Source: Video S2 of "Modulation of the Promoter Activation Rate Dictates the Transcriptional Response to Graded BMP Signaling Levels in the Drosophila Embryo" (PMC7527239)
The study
The authors film transcription of endogenous BMP target genes in living early Drosophila embryos and use computational modelling to infer how promoters behave in cells at different positions in the BMP signalling gradient, which is centred on the dorsal midline.

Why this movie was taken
It is part of the basic description of one target gene, hindsight (hnt). One hnt allele carries 24 MS2 loops in its 5′UTR; the mother supplied MCP-GFP, which binds the loops in new RNA, and Histone-RFP. Nuclei are red; MCP-GFP is gray, and a bright spot in a nucleus marks a site of nascent hnt transcription. Left panel: both channels; right panel: apparently MCP-GFP alone. Dorsal view of the central and posterior embryo, probably anterior to the left. Maximum projection of confocal slices 1 µm apart, 40× objective, 20 s per frame. Imaging began before nuclear cycle 14 and, per the methods, runs to the onset of gastrulation. No scale bar is visible.

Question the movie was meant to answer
When and where do nuclei transcribe hnt, and how does the signal in individual nuclei change over time?

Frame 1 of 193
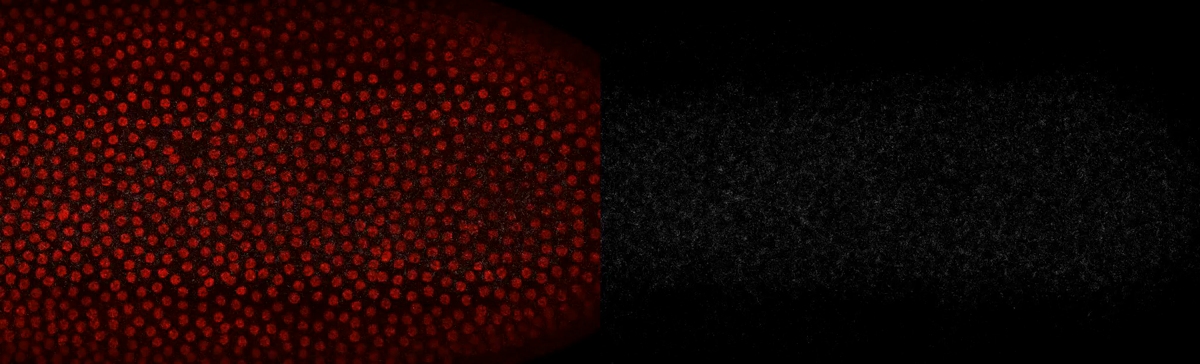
This embryo is a syncytium: its nuclei share one cytoplasm just beneath the surface and divide nearly in step until membranes enclose them in cycle 14. From other work, Dpp and Scw, the BMP ligands, are shuttled dorsally by Sog and concentrate at the midline, where receptors phosphorylate Mad. With Medea, pMad enters nuclei and activates targets such as hnt, whose zinc-finger protein is needed in the amnioserosa, the tissue that forms from the dorsalmost cells. Here each new hnt transcript from the tagged allele folds into 24 loops near its 5′ end, so maternal MCP-GFP collects on RNA soon after polymerases start along the gene. Spot brightness therefore reports how many nascent transcripts the locus carries, and the movie asks how position in the BMP gradient sets when and how strongly each nucleus fires.

The nuclei have most likely just left the last synchronous division and are starting cycle 14: they are single but small, compact and strongly Histone-RFP positive, and packed only about 1.4 nuclear diameters apart. None holds a convincing MCP-GFP spot; the protein gives only fine speckle, seen largely between nuclei, consistent with unbound MCP-GFP. hnt is thus silent or below detection, even in dorsal nuclei, which probably have had too little time since mitosis and too little BMP signal.

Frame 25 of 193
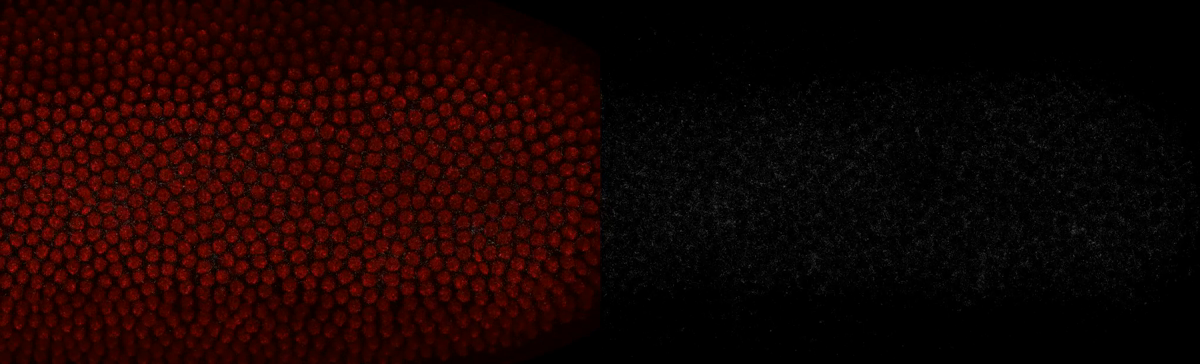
The nuclei have spent these eight minutes reforming and swelling at the start of their interphase, and hnt has stayed silent or below detection. Each nucleus widens by about 30% while the spacing barely changes. Roughly half the growth comes in the first 100 seconds and most of it within four minutes, and Histone-RFP dims as it happens. This fits nuclei that had only just left mitosis: they import protein and water, their chromatin loosens, and the same histone spreads through a larger volume.

In the last minute or two Histone-RFP looks slightly more granular in many nuclei. In early cycle 14 this is more likely repeat-rich heterochromatin beginning to compact than chromosomes preparing to divide.

MCP-GFP remains a fine speckle, mostly in the cytoplasm between nuclei, with no lasting spots even near the dorsal midline. Having chromatin open for minutes was thus not enough for detectable hnt transcription; the BMP signal probably has yet to build up.

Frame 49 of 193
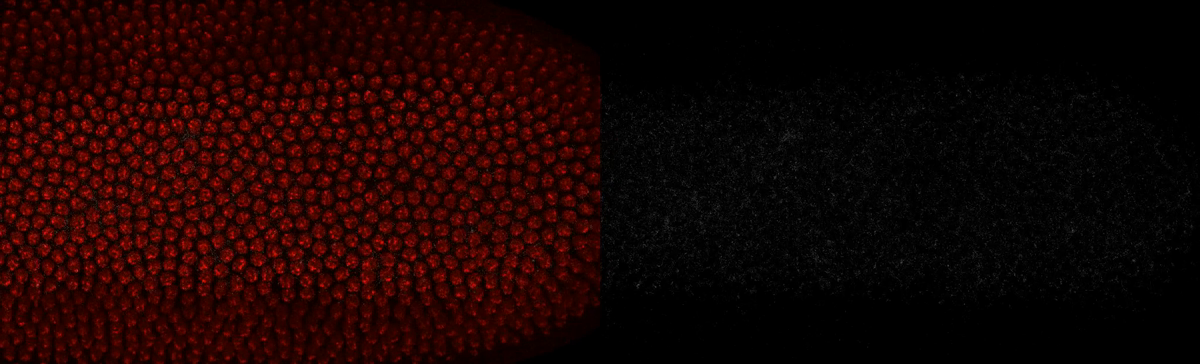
The nuclei are gathering parts of their chromatin into compact domains during what is most likely cycle 14 interphase, and hnt remains silent or below detection. Histone-RFP sharpens steadily over these eight minutes from faint grain into several bright foci and short bars per nucleus, while the nuclei narrow slightly and stay round and single. So slow and partial a change is not prophase, when all the chromatin would condense within a few minutes.

The foci are probably satellite heterochromatin. In other work on cycle 14, compacted satellite foci replicate late on a drawn-out schedule and acquire heterochromatic marks, which lengthens S phase to about 70 minutes (PMC5963817).

These foci report DNA packing, not transcription: MCP-GFP forms no matching spots and stays as fine speckle between nuclei. The long interphase leaves hnt ample time to respond; its activating input probably has not reached threshold.

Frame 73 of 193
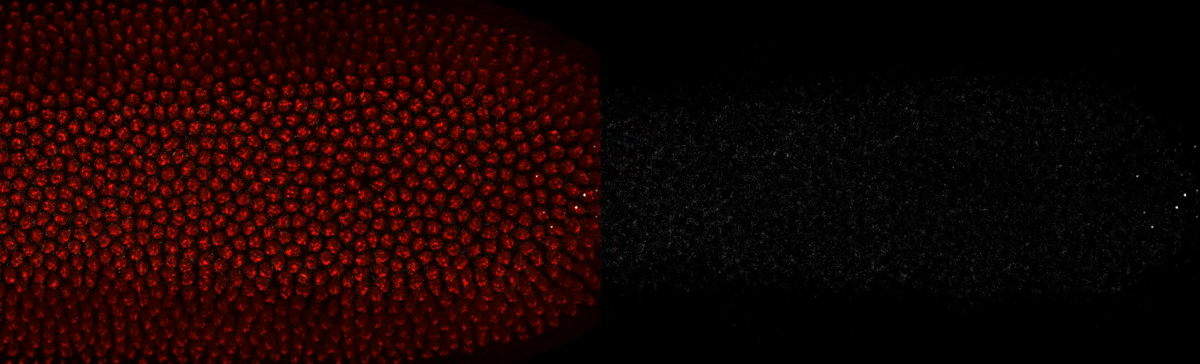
A few nuclei have now begun transcribing hnt, mostly near the dorsal midline toward the posterior end. MCP-GFP gathers into one sharp spot there about four minutes into this interval, then into a handful in separate nuclei by the end. Another nucleus somewhat farther forward fires for about two and a half minutes and has faded almost to background by the last frame, as expected of a promoter that switches on and off. Firing thus starts sporadically, nucleus by nucleus. The posterior lead may reflect terminal patterning inputs added to BMP, since most of the midline is still silent.

The nuclei are still undivided after 24 minutes, longer than an earlier syncytial cycle would allow, which supports cycle 14. Their Histone-RFP foci, brighter still, fit heterochromatin consolidating in this long interphase. The narrower dorsal profiles and drawn-out nuclei on the flanks fit apicobasal elongation during cellularization. This long interphase gives hnt time to respond as BMP signal builds.

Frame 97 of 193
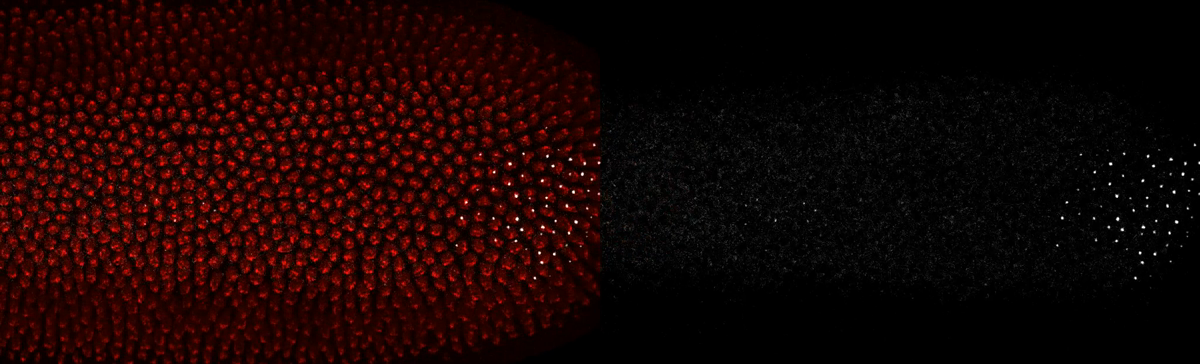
The posterior nuclei have turned hnt on as a group, while the central dorsal midline is only starting to fire. Posterior MCP-GFP spots rise steadily from a handful to nearly 60 over eight minutes, about one per nucleus as a single tagged allele predicts. The active patch spreads forward and sideways as more nuclei join. Many spots also brighten, so those loci are carrying more nascent RNA; spots at the front edge are generally dimmer, probably because these nuclei began later or receive less activating input.

From other work, hnt is also expressed in the posterior midgut primordium, so this broad patch probably depends at least partly on terminal (Torso) signalling. It should not be read as a simple map of BMP.

In the central embryo one nucleus, about four nuclei to the side of the row where others later appear, stays lit for nearly three minutes and then falls silent. In the last three to four minutes about ten loci near the midline become detectable, several of them lasting two minutes or more. BMP input there is probably just becoming sufficient. Still no division after 32 minutes further supports cycle 14.

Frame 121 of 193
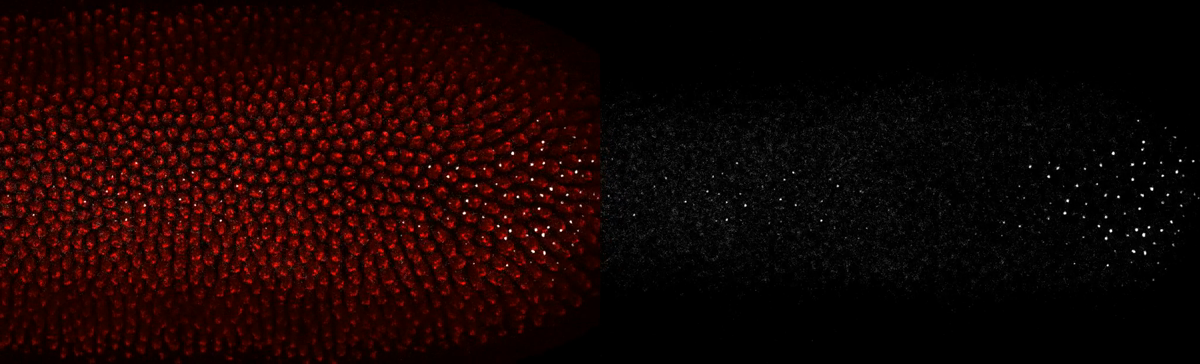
The dorsal midline has now joined in: nuclei in the central embryo are switching on hnt along a narrow strip. MCP-GFP spots there increase unevenly over these eight minutes, from about ten to nearly 30, within a band about four nuclei wide. From other live imaging, the BMP signal refines from broad and weak to a narrow, intense midline peak before gastrulation (PMC11381920), so these nuclei have probably reached hnt's high BMP threshold while their lateral neighbours have not. Most central spots are dimmer than posterior ones, and silent nuclei lie between active ones. Such mosaic firing suggests promoters that are recruited at different times and are often off, even at similar BMP levels.

The posterior patch passes its widest extent. It grows to roughly 80 active loci in the first five to six minutes, then slips back to about 65, and neighbouring spots still differ in brightness. Between it and the central strip, most midline nuclei remain silent, so the strip is arising locally rather than growing out of the patch. This supports separate regulation of the two domains, with an anterior–posterior input probably modulating the BMP response.

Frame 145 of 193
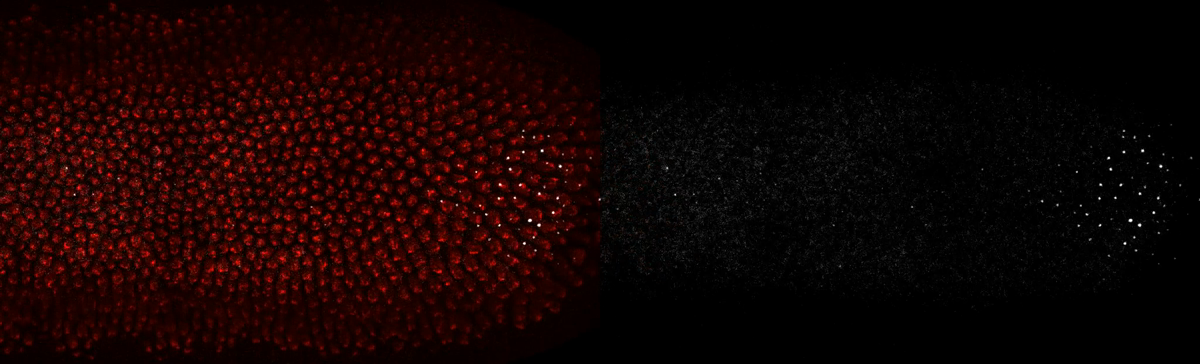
The central strip has passed an early peak and is falling quiet, while the posterior patch keeps firing with fewer nuclei. Near the midline, MCP-GFP spots reach about 35 within the first minute or two, then become sparser and dimmer until fewer than ten remain. Because each 5′-tagged RNA stays labelled until its polymerase finishes the gene, new initiation must have dropped some time before the spots vanish. Most of these loci have probably entered an off period, perhaps because BMP input or promoter competence fell for a while; this need not be permanent repression.

The posterior patch shrinks from about 65 spots to about 45, many still bright, with losses mainly at its margins, so a stronger or additional activating input probably sustains it.

Histone-RFP still shows intact, undivided nuclei, so mitosis cannot explain the silencing. Nuclei look rounder and fainter in places, however, so loci shifting out of the imaged depth could account for some losses.

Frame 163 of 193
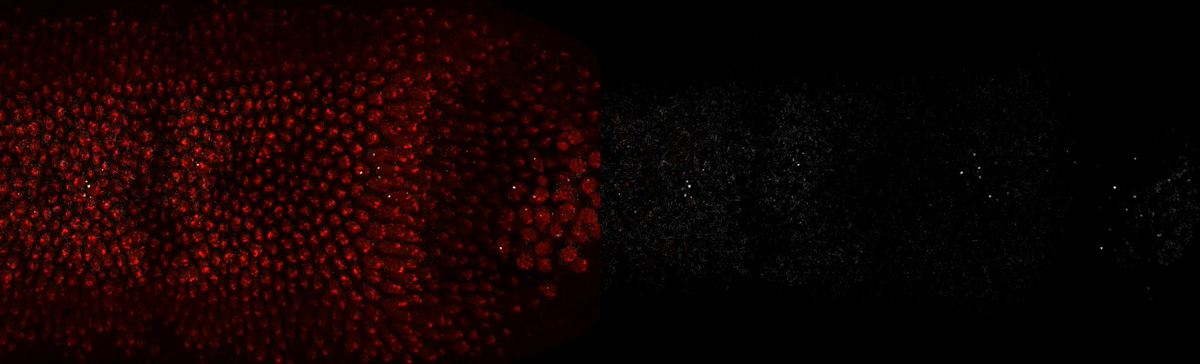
The embryo has begun gastrulating. Over these six minutes the posterior tissue sweeps forward along the dorsal side, slowly at first and fastest after the midpoint, bringing in large, round nuclei with even Histone-RFP. These are almost certainly pole cells, the future germ cells, riding on the posterior midgut primordium as that epithelium bends inward and germband extension begins. Somatic nuclei ahead are crowded and drawn forward, then leave a dim, sunken zone. A dark transverse groove deepening across the central dorsal surface is probably a dorsal fold.

MCP-GFP spots in the posterior patch fall from about 45 to fewer than 20, now split between the crowded somatic front and the leading edge of the pole-cell group. Some loci may have stopped firing, but many nuclei have probably tilted or sunk out of the imaged depth, so the count no longer measures promoter activity alone. The patch's front nuclei move forward with their spots, rather than hnt spreading to new nuclei. Two nuclei in advance of the main pole-cell group keep their spots through almost the whole interval, so they were already active before they moved.

A few midline nuclei near the central groove are firing again or brighter, supporting the earlier view that the quiet period was not permanent repression.

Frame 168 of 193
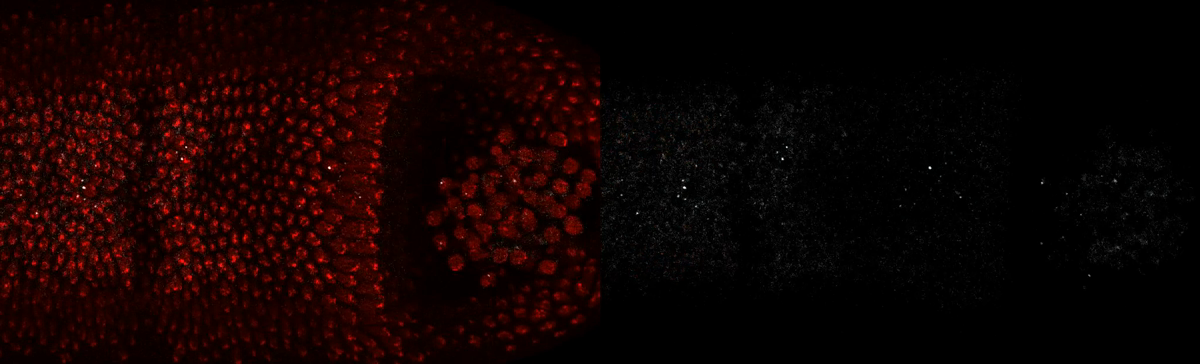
The posterior tissue is folding inward while being pushed forward along the back. Over 100 seconds the pole cells advance faster than the rim of crowded somatic nuclei ahead of them. The dim nuclei between sink almost entirely from view, leaving a dark hollow in front of the pole cells. This is probably the posterior midgut primordium invaginating, in part through apical constriction, as germband extension drives it forward. Dorsal tissue between the rim and the sharpening transverse groove also shortens, suggesting that it is compressed and is buckling at the groove.

Several MCP-GFP spots travel with large nuclei at the front of the pole-cell group. Germline transcription is largely repressed at earlier stages, so these may be midgut nuclei seen in projection beneath or between them; early pole-cell firing cannot be excluded. Ahead of the rim most spots fade, but one persists strongly. Near the groove a few midline nuclei fire more brightly, so hnt transcription there continues during folding.

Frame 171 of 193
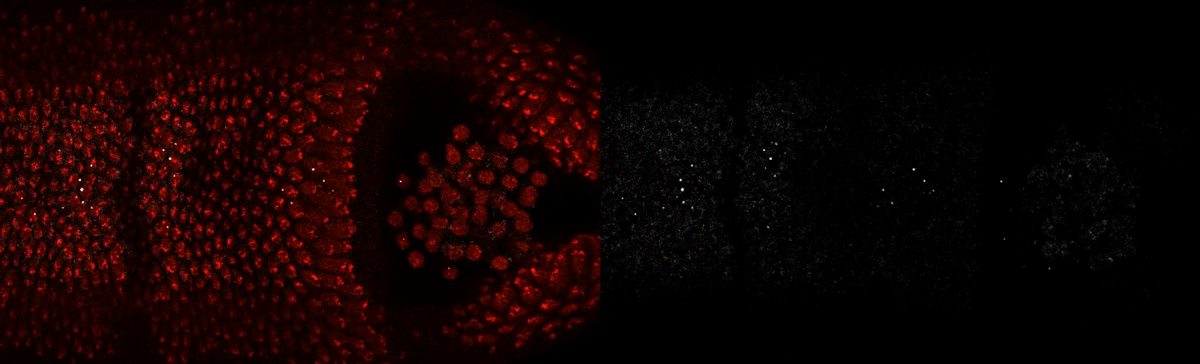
The germband is carrying the posterior end of the embryo over onto the back. In one minute the pole cells move forward steadily, faster than the rim of somatic nuclei ahead, so the hollow between them narrows. Brightly foci-marked somatic nuclei come into view behind them as two lobes separated by a dark midline cleft. The lobes are probably ectoderm brought around the posterior pole, and the cleft may be the back of the midgut pocket or the closing ventral furrow. The groove also shifts slightly forward, and tissue between it and the rim keeps shortening.

Three MCP-GFP spots at the front and edge of the pole-cell group stay with the same nuclei, while an inner one weakens. This makes firing within the group more plausible, though midgut nuclei beneath remain possible.

Dorsally, a few midline nuclei on both sides of the groove keep transcribing hnt, and several near the persistent locus ahead of the rim are active too. Folding therefore does not shut the gene off there.

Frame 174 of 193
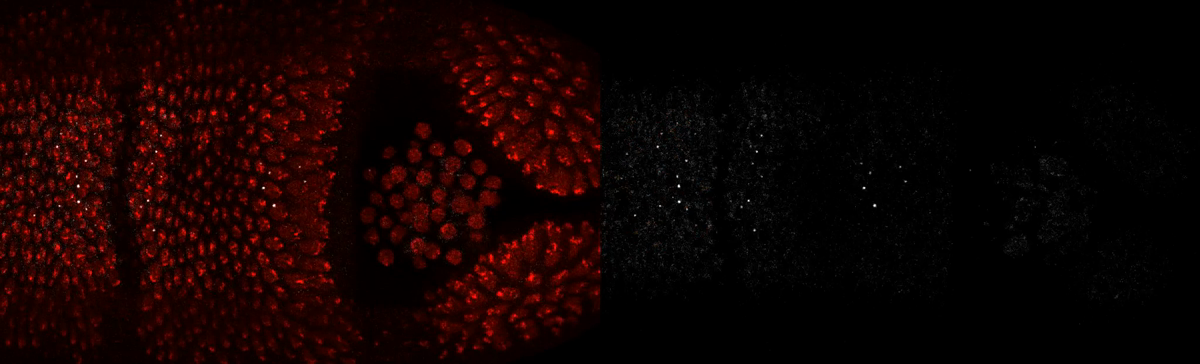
Germband extension is carrying the pole cells and the somatic rim ahead of them forward together. Over this minute both advance by about the same distance, so the hollow between them stops narrowing. Behind the pole cells, the two lobes of tissue expand forward and converge, closing roughly half of the midline cleft. This is probably ectoderm crowding in around the midgut pocket as the pole cells are carried into it. The rim moves more than twice as far as the groove, so the dorsal tissue between them is shortened, and the rows of dorsal nuclei slide sideways, away from the midline, as that tissue spreads.

hnt activity on the back is recovering: detectable loci ahead of the rim rise from about 20 to about 26, scattered over a wider band as their nuclei are carried apart. Among neighbours just ahead of the rim, the strongest locus weakens while one beside it becomes the brightest MCP-GFP spot. Such independent changes favour asynchronous promoter firing, although tissue tilt may contribute. Spots at the front and edge of the pole-cell group flicker and weaken as their nuclei dim, so those losses probably partly reflect sinking rather than silencing.

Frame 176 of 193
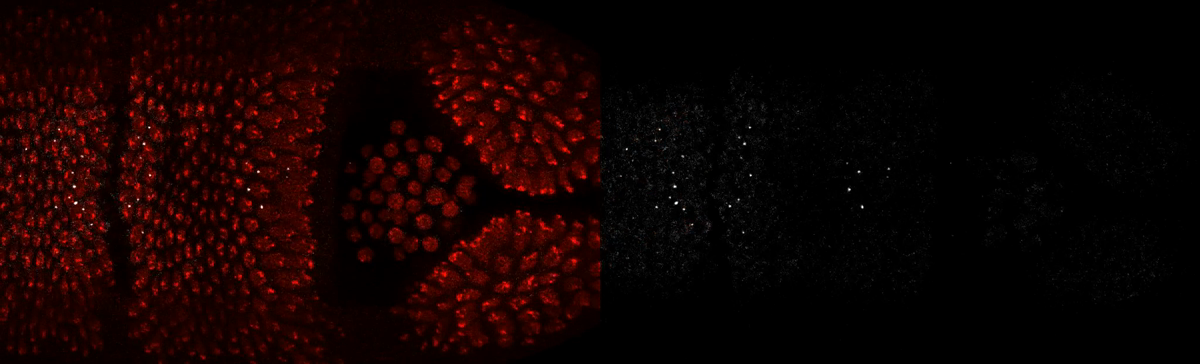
Over these 40 seconds, germband extension pushes the posterior tissues forward almost as one sheet. The rim and the front of the pole-cell group advance by similar amounts, so the hollow between them stays open. The rear pole cells and the ectodermal lobes behind gain slightly on that front, packing the group a little more tightly. The groove drifts forward less than the rim, so the dorsal tissue between them is still shortening.

The hnt loci hold up through this movement. The same five MCP-GFP spots ahead of the rim persist: the brightest fades somewhat while weaker ones brighten, as expected if promoters fire independently. Just ahead of the groove, a few more midline nuclei become detectable, probably resuming bursts or tilting into better view.

At the leading edge of the pole-cell group, one dim nucleus keeps its small spot, while the MCP-GFP speckle around other pole cells weakens, probably as they sink. This locus could still belong to midgut epithelium beneath them.

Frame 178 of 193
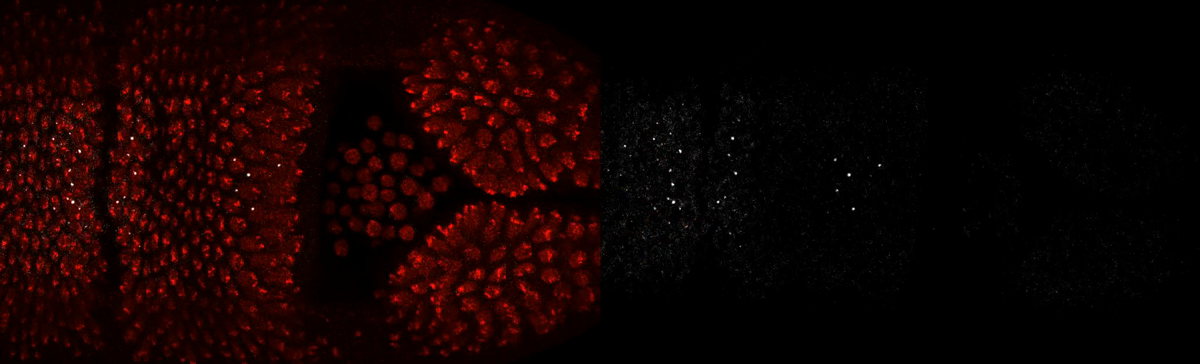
The midgut pocket is probably deepening while germband extension carries it forward, so the pole cells sink as they travel. The front and flanking pole-cell nuclei dim steadily over these 40 seconds, while those in the middle and rear stay clearer. The ectodermal lobes advance fastest, the pole cells a little slower and the rim slowest, so tissue is piling up from behind and the hollow narrows slightly. The lobes also draw closer just behind the pole cells, narrowing the midline cleft there.

Toward the rear of one lobe, a few ectodermal nuclei lose their diffuse Histone-RFP and show short, bright rods instead. This is probably chromosome condensation at the start of the first local mitoses of cycle 14.

The small MCP-GFP spot at the front of the pole-cell group fades with its nucleus, which favours loss of depth over silencing and leaves its cell identity unresolved. Ahead of the rim, the same five nuclei keep transcribing hnt, but a neighbour overtakes the formerly strongest locus. Midline loci on both sides of the groove brighten while others nearby hold or fade. These nuclei remain in view, so asynchronous bursting is the likelier explanation.

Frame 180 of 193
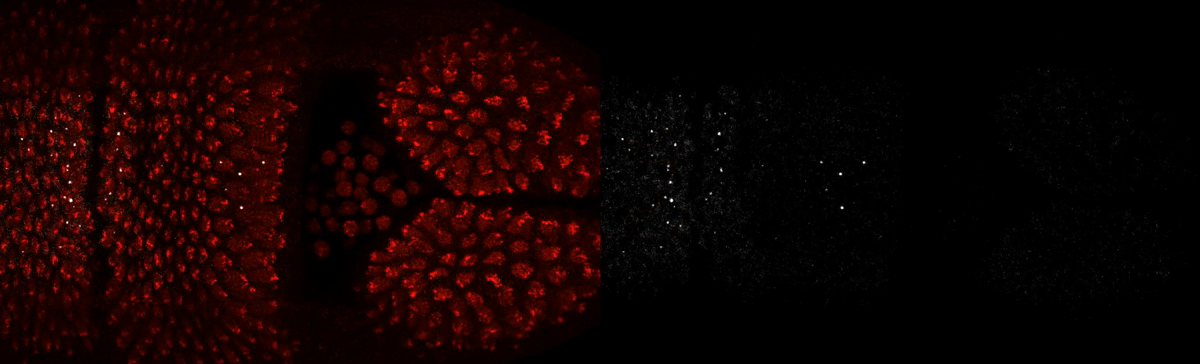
The posterior tissues keep crowding forward as the midgut pocket deepens. Over these 40 seconds the ectodermal lobes and the rear pole cells advance together, faster than the front pole cells and the rim, so the germ-cell group is squeezed lengthwise. Two pole cells beside one lobe lose most of their Histone-RFP and others dim, consistent with continued sinking into the pocket. The groove moves only about half as far as the rim, so the dorsal tissue between them is still being compressed.

Ectodermal cells are entering mitosis. In the rear of one lobe several nuclei now hold only ragged, bright chromosome masses with dark surroundings, as in prometaphase, while the lobe-front nuclei stay in interphase. The other lobe lags, with a single clearly condensed figure.

hnt transcription is strengthening near the midline just ahead of the groove: existing MCP-GFP spots brighten and several new ones join them in a short, dense row. Just behind the groove, spots hold or weaken. The crowding comes partly from compressed tissue, but the brightening probably reflects renewed bursting, with tilt at the fold possibly contributing. Ahead of the rim, one locus nearly disappears while the rearmost brightens, so those promoters still fire out of step.

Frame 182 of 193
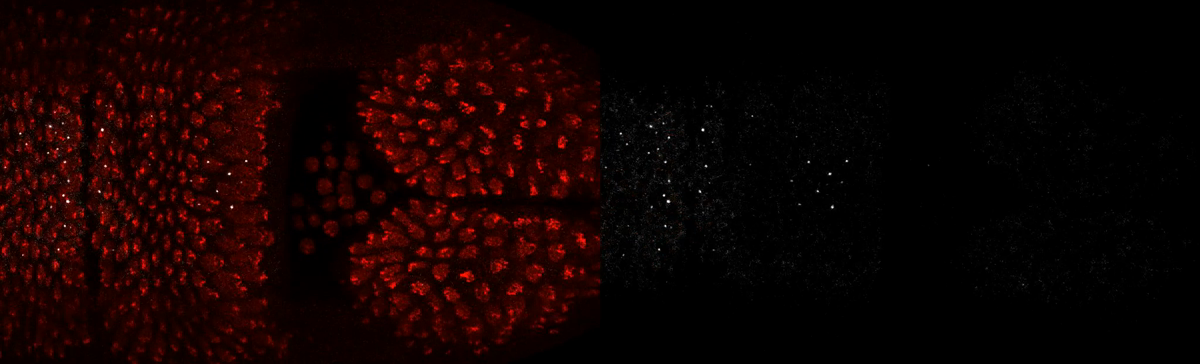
The first ectodermal division of cycle 14 is now visible. In the rear of one lobe a chromosome mass opens into an oval ring and, within 20 seconds, two compact daughter masses lie apart, so this cell has passed through anaphase about 60 minutes into the movie. Several neighbours hold plates or ragged prometaphase figures while the lobe-front nuclei remain in interphase, as expected of the local mitotic domains known from other work.

Germband extension keeps packing the pole cells into the midgut pocket. The lobes advance more than half as fast again as the rim, and several germ-cell nuclei at the flank and rear fade almost entirely from Histone-RFP, consistent with further sinking. The groove moves about half as far as the rim, so the dorsal tissue between them continues to shorten.

hnt transcription continues on the back. Ahead of the rim, the locus that had nearly vanished recovers and two weak ones become detectable. Just behind the groove, one MCP-GFP spot brightens as a neighbour fades, which again favours independent bursting, though tilt may contribute.

